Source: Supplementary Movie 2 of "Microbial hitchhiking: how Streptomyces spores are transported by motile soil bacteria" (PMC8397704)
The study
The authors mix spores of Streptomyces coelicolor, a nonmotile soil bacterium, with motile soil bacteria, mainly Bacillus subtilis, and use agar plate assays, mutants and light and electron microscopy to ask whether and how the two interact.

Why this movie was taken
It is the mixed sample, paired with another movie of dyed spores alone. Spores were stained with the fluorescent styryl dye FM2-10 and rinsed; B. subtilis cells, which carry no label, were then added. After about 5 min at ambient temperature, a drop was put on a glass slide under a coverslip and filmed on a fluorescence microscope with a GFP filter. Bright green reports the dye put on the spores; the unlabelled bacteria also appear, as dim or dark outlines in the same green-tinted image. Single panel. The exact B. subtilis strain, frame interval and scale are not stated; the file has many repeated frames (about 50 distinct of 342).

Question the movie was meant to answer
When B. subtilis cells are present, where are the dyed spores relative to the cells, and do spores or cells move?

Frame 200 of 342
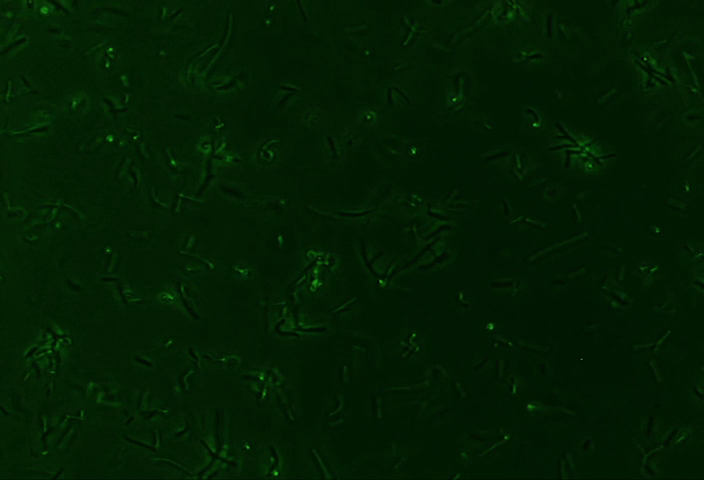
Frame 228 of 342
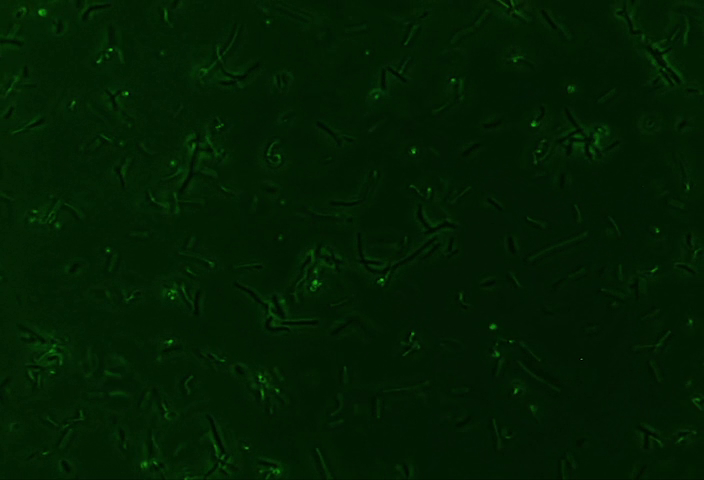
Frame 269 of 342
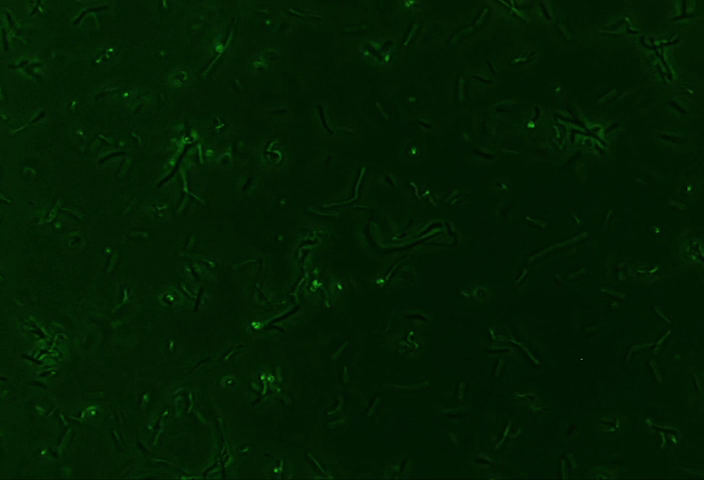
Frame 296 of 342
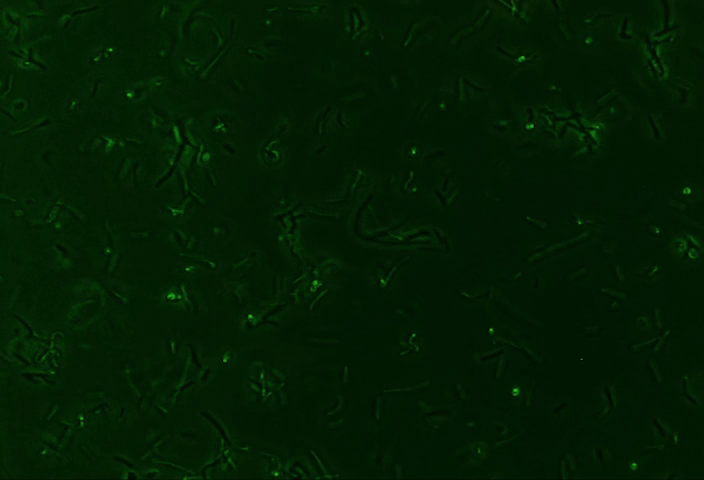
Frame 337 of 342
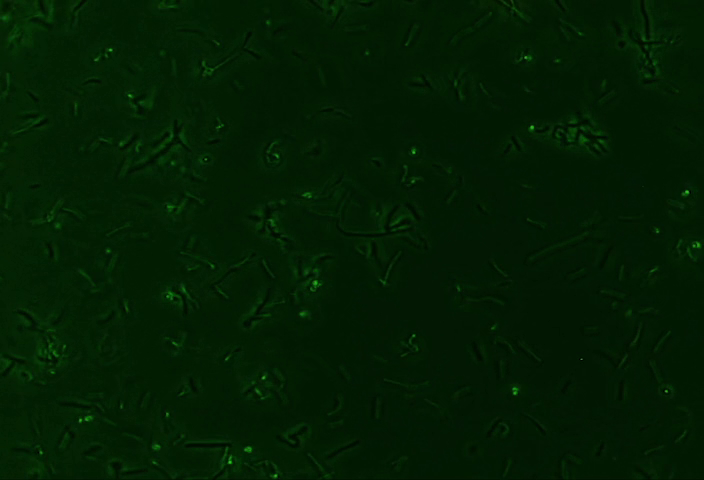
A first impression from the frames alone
A beaded, spore-signal-bearing column separates from the anchored central spores and moves off as a unit. Seen: the lower central spores keep their place while the column above them, continuous with them around frames 193-250, becomes a separate zigzag of dark rods with beads of signal by frames 289-317. It moves up and left, leaving a gap. The notes recorded fading and regrouping here, but not this departure. Inference: rods may have pulled part of a spore cluster free, or a mixed aggregate broke at a weak joint and drifted. It may be better evidence of shared transport than the isolated pair at upper centre, because the start, the gap and the moving group are all in view. Bead identity is uncertain, since tilted rods also look bright, and drift runs broadly the same way.

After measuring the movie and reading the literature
Hinged bacterial chain breaks away beside stuck spores
In one event in one movie, a folded chain of unlabelled bacteria held beside bright particles stuck to the glass unfolds, loses its link and drifts off; whether it carries any spores, and what pulled it, could not be tested.

Said first: the tests needed to call this spore transport could not be run. Dye and transmitted light share one channel, there is no depth series, and no rod-only or paralysed-flagella movie. What follows is one event in one movie.

The first reader saw a beaded column leave the central spore cluster. A departure is seen; the cargo is not established. Among 50 distinct images, 3 of 3 named central particles keep their places, and other fixed spots exclude stage movement. Beside them a group of dark rods, present from the start, folds into a hook and stays hinged just to the left. From about frame 241 it unfolds: hinge-to-tip distance, read by hand, grows from 24-28 px to 65 px at 289. A mask confirms this in three images but loses the hinge in the other later ones. At 289 a thin link is visible; at 296 it is gone and signal spread in the gap halves, 18 to 9 grey levels.

The motion is mixed evidence. Over 269-296 the column's dark rods move 7.0 px per image, while 0 of 4 neighbouring clumps exceeds 2.2. Before that (3.1 against 2.0-3.5) and after the break (2.3 against 0.8-2.5) it moves like its neighbours, and template tracking gave no excess over 241-289. So a brief pull, elastic release or local flow may accompany the break, but the departure itself looks like drift.

The beads are also mixed. The folded column earlier reached 157, near the anchored particle's 161, which favours spores in it. But brightness came and went, and from 262 to 296, six successive images, nothing exceeded 83; a pair at 303-337 cannot be joined to the beads at 241. Rods were less sharp during the gap, which allows defocus; yet they were nearly as unsharp at 310-337 with beads visible. Flickering clumps elsewhere may contain spores, and some published spore-cell pairs vary too, so flicker decides nothing.

The source paper describes spores at cell poles, cells turning about stuck spores and spore-flagella clumps, not this; its supplement could not be read. The nearest other paper opened has flagella pulling mutant B. subtilis into aggregates. What remains new is one tethered multi-rod clump coming loose, a modest variant of known tethering. A second parting nearby was noticed by eye but not surveyed. Two separate channels and flagellar mutants are needed.

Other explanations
1. Dyed spores carried off with the rods: about 0.3. For: column beads reached 157 at 139 and 152 (anchored particle 161), and a bright pair is followed for all 6 images 303-337. Defocus could explain the gap: rod sharpness (curvature) fell from 8.8-13.7 at 241-255 to 5.3-7.2 at 262-296. Against: six images without any value above 83; sharpness at 310-337 (6.9-8.1) is nearly as low although beads of 87-111 are visible; dark pixels do not fade.
2. Beads are tilted, overlapping or phase-bright rods: about 0.55. For: intermittent brightness. Against: no clean rod-only control; the window on a flat stuck rod is mostly 40-82 and reached 97-131 in 4 of 50 images, where passing objects were not excluded; other clumps reach 148-151 but may hold spores. Accepted spore-pole panels in Movie 1 also vary (peak CV 0.01-0.32), so variation does not disprove spores.
3. Passive drift or local flow as main driver: about 0.5. For: equal speed before and after the break. Against: the 269-296 burst. Field-wide block correlation was too weak to settle it (0.06-0.53).
4. Different rods passing above, or projection overlap only: about 0.15. Followed image by image, but the mask is often disconnected.
5. Stage motion, splice: below 0.03.

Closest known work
Nearest opened: PMC8397704 (source): same sample; spores act as flagellar tethers, cells pivot about stuck spores, clumps of spores in flagella. Left as new: only that, once, a multi-rod clump hinged beside stuck particles unfolded and separated.
PMC11500573 (opened, excerpts): flagellin-mutant B. subtilis; flagellar rotation pulls associating cells into aggregates; a mutant without spores, and no break in the excerpts read.
PMC11730352 (opened, excerpts): pLS20 mating clusters of B. subtilis in liquid that recruit other species; different cause.
PMC4403855 (abstract only): bundles of B. subtilis chains in loops that push themselves; no cargo.
PMC9849799, PMC6959979, PMC9429929 (abstracts only): spreading with motile bacteria at plate or population scale.

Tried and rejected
Template tracking of the column slipped after 289. The threshold mask fragmented in most late images. Block correlation could not measure drift, though it recovered an injected shift at 0.85-0.95. The defocus test was indecisive: rods were less sharp while beads were missing, but nearly as unsharp later with beads present. The first draft's claim that the group moves off faster than its neighbours is narrowed to frames 269-296; after the break it does not. Movie S1 offers no rod-only control.

